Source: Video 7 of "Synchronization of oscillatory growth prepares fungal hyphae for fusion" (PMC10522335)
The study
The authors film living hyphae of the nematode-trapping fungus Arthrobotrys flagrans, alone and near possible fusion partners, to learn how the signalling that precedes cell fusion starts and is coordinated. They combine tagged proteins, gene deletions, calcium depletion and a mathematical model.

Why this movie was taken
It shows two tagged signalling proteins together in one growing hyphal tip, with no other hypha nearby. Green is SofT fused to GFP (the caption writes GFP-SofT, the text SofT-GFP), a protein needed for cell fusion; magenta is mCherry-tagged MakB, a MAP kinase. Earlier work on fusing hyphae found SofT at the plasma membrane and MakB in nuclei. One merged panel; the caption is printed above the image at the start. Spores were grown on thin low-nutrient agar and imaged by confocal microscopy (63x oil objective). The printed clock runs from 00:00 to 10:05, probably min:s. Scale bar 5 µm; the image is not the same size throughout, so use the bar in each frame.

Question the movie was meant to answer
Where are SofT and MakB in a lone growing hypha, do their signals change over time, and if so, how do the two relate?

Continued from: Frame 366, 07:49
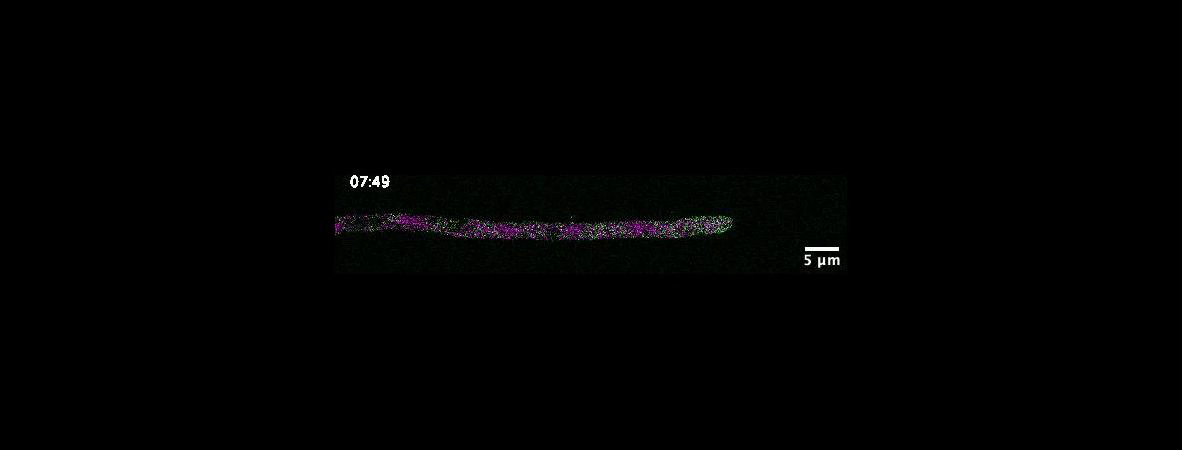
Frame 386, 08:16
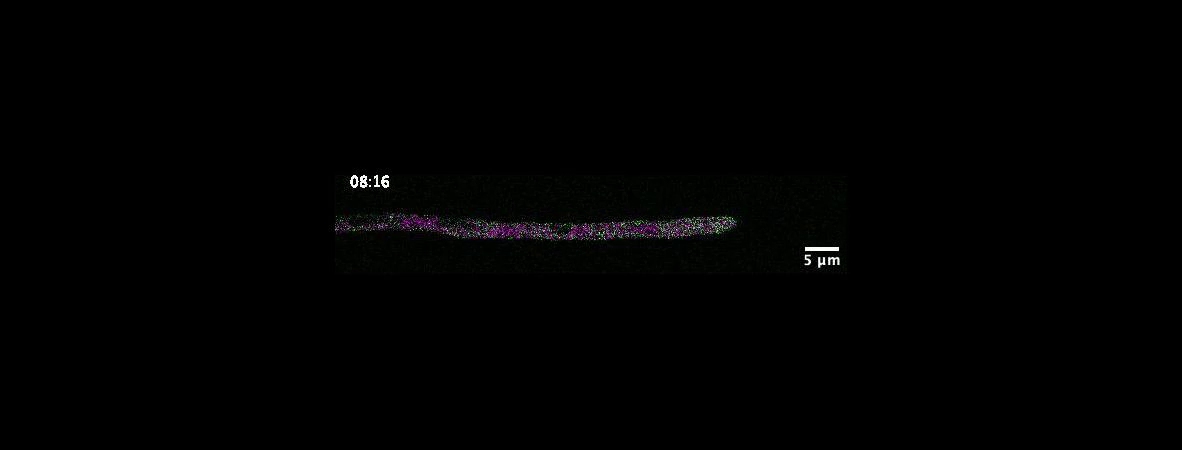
The lone tip is in the cytoplasmic phase between SofT bindings, and its two proteins are becoming more evenly mixed. SofT stays grainy through the front 8-10 µm, with no continuous cortical outline. The front's excess of SofT shrinks, leaving the dome pale by 08:16, where the signals probably overlap. The tip passed through the same state at 01:21, 03:44 and 05:53, so this intermediate phase recurs too. SofT is probably spreading back through the cytoplasm after its release.

MakB's leading patches, about 13 and 23 µm behind the apex, become fainter and less distinct by 08:16, while those further back stay clearer. This fits continued, uneven release from probable nuclei; local focus could contribute. MakB has no convincing apical cap. If the rhythm holds, SofT and MakB should both return to the tip at about 09:15.

The tip grows about 0.3 µm, perhaps a little slower than before, though close to the measurement limit.

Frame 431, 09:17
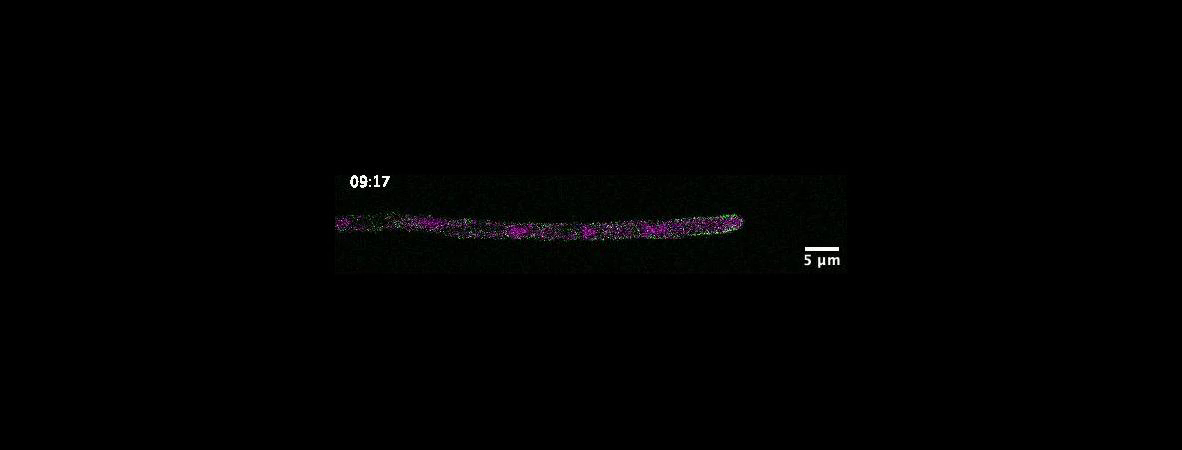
The lone tip binds SofT to its cortex for a fifth time, on schedule, as MakB gathers at the apex and in the probable nuclei. SofT stays grainy through the front 8-10 µm until 08:57-09:04, traces the flanks by 09:11 and outlines them fully by 09:17. The four earlier outlines were fullest near 00:27, 02:43, 04:59 and 07:08, so this one extends a SofT rhythm of about 2.2-2.3 min without a partner.

MakB marks the extreme apex at 09:11, just as SofT's outline starts, repeating the order at 04:38-04:59. By 09:17 MakB dominates inside the dome, framed by SofT, so the two occupy neighbouring zones together rather than taking turns. Inside the dome MakB itself rises little, so much of that dominance comes from SofT leaving the interior; the mark at the extreme apex does not have that explanation.

MakB's patches, about 13, 23, 33 and 46 µm behind the apex, become compact again, strengthening the link between cortical SofT and nuclear MakB.

The tip grows about 1.3 µm in the minute.

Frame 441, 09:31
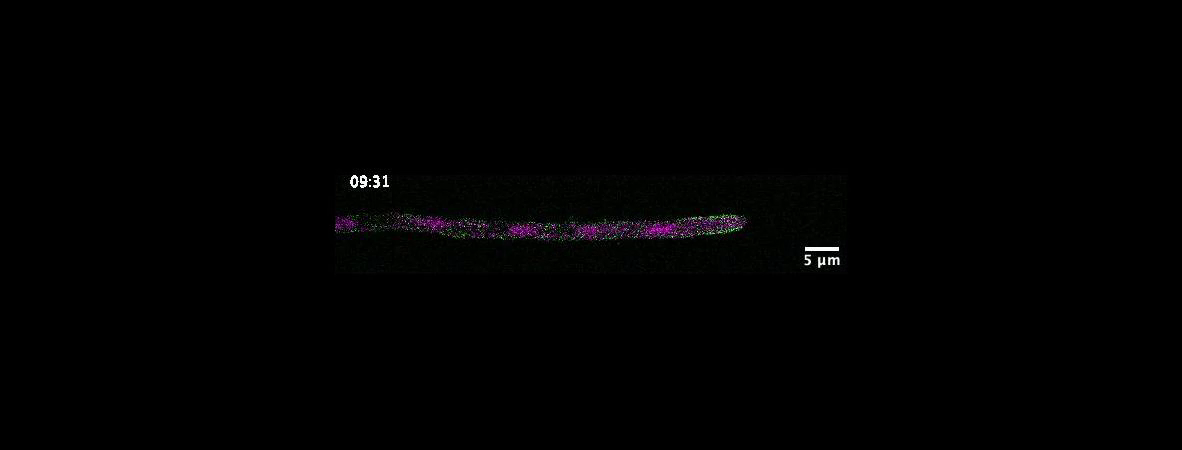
The hypha holds the fifth SofT binding phase, with SofT on the tip cortex and MakB in the probable nuclei. SofT's outline is strong at 09:17-09:24, when it lines both flanks of the front 7-8 µm, and it is still present at 09:31. It has lasted about 20 s since 09:11, so after the 35-40 s outlines of earlier rounds its release should follow within half a minute or so.

MakB's patches, about 13, 23, 33 and 46 µm behind the apex, are at their most distinct at 09:31, and the leading one becomes denser. MakB thus probably keeps concentrating in nuclei while SofT is membrane-bound.

MakB is less dominant inside the dome than at 09:17 and no longer forms an apical cap, although SofT is still bound. This repeats the earlier order: MakB comes to the extreme apex first and leaves first, while SofT stays on the flanks.

The tip grows about 0.3 µm, so extension continues during binding.

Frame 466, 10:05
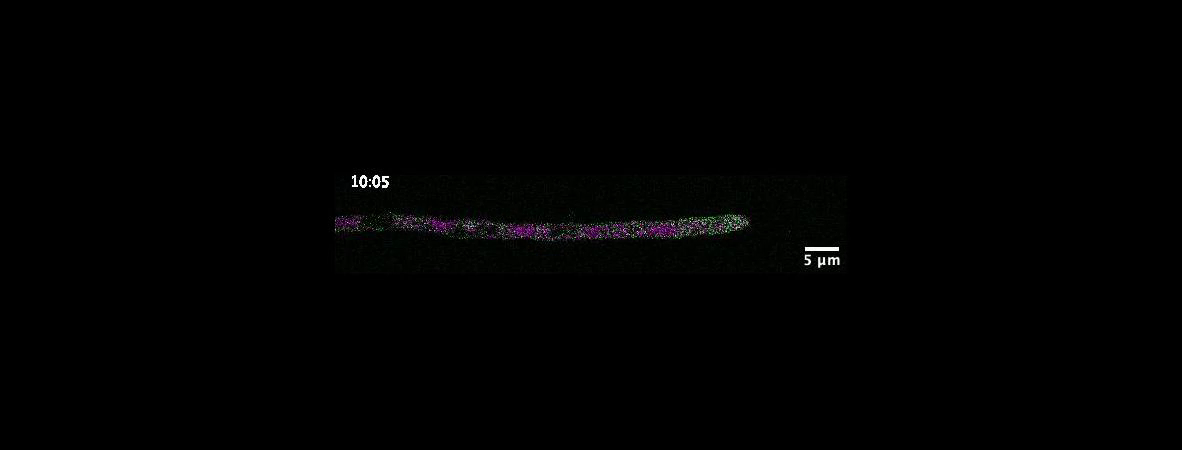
The lone tip releases SofT from its cortex for the fifth time. SofT still marks the flanks at 09:38, loses that outline unevenly from about 09:45 to 09:58, and by 10:05 is grainy signal through roughly the front 8-10 µm. Five rounds of binding and release, about 2.2-2.3 min apart, make a self-sustained SofT rhythm the best reading, with no partner in view.

MakB's patches, about 13, 22, 32 and 45 µm behind the apex, become somewhat looser by 10:05, with mixed SofT and MakB signal between them. This again fits partial nuclear release as SofT leaves the membrane; the patches have sharpened with all five outlines, starting with the one at 00:13-00:34. MakB forms no apical cap now, as expected in the release phase, since its visits to the apex have come just before or with the start of each SofT outline.

The tip grows about 0.1-0.3 µm, perhaps slightly slower, though near the measurement limit. Such cycling could keep a hypha ready to synchronise with a partner, which this movie cannot test.

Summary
This lone hypha extends by polarised apical growth, adding about 10 µm in 10 min (near 1 µm/min), while its fusion-signalling proteins cycle together between compartments. SofT outlines the apical cortex five times, most fully near 00:27, 02:43, 04:59, 07:08 and 09:24, a period of about 2.2-2.3 min, each full outline lasting roughly 20-40 s. Between outlines it is dispersed in the cytoplasm (01:21, 03:44, 05:53, 08:16); its excess at the front is greatest as the outline breaks up and then evens out, as expected if it leaves the membrane and spreads rearward. MakB's patches, probably nuclei, sharpen with every outline and loosen afterwards without vanishing. MakB also visits the extreme apex, slightly before SofT is fully bound. In interacting *Neurospora* germlings MAK-2 and SO alternate at the tip in a cycle of about 8 min [PMC4238974], and neither is found at the tips of non-interacting cells [PMC13075794]. This hypha differs on both counts: it cycles alone, and its two proteins are active together. Such a rhythm could let a hypha synchronise with a partner it meets, but no partner appears here.

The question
The movie answers most of it. SofT alternates between the front cytoplasm and the apical cortex, and MakB between cytoplasm and persistent, probably nuclear patches. The two rise and fall together (correlation 0.84, no measurable lag), so nuclear MakB and cortical SofT are in phase in this lone hypha. At the tip they overlap rather than take turns: MakB at the extreme apex (00:00, 02:30, 04:38 and 09:11, weakly near 07:15) leads SofT's flank outline by about 20 s, and both are there at 00:20 and 04:59. MakB's apical rhythm is fainter than the other two. The companion movie of MakB alone shows the same 2.3-2.4 min nuclear and apical rhythm, and the one of SofT alone shows recurrent outlines about 2.7 min apart, so overlap of the two signals in the merge does not create the rhythm. A periodic focus shift is unlikely but not excluded, and no nuclear marker is shown.

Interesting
1. Extension never stops, but it may pulse. The tip seems faster (about 1.2-1.3 µm/min) in the 20-70 s before each SofT maximum than in the 20-70 s after it (about 0.7-0.75). The difference is within the noise, and MakB arriving at the apex could itself shift the apparent edge. Growth pulses in step with SofT and MakB have been reported for this fungus [PMC13075794]. Low confidence here; test with faster imaging of tip position in transmitted light.

2. MakB's patches travel forward with the tip. Between 03:44 and 10:05 the leading patch moves about 9.5 µm while the tip moves about 6.3 µm, closing its distance from about 16 to 13 µm. If they are nuclei, they migrate actively and partly independently. Sure of the movement, less of the identity; test with a histone marker and microtubule or dynein inhibition.

3. SofT's binding is not confined to the dome. The cortex 18-43 µm behind the tip brightens in step with it, at about half the relative strength or less. The rhythm may therefore run along the whole compartment and be strongest at the tip. Moderate confidence, because the rear signal is weak; test with a membrane marker, and ask whether calcium depletion stops tip and shaft together.

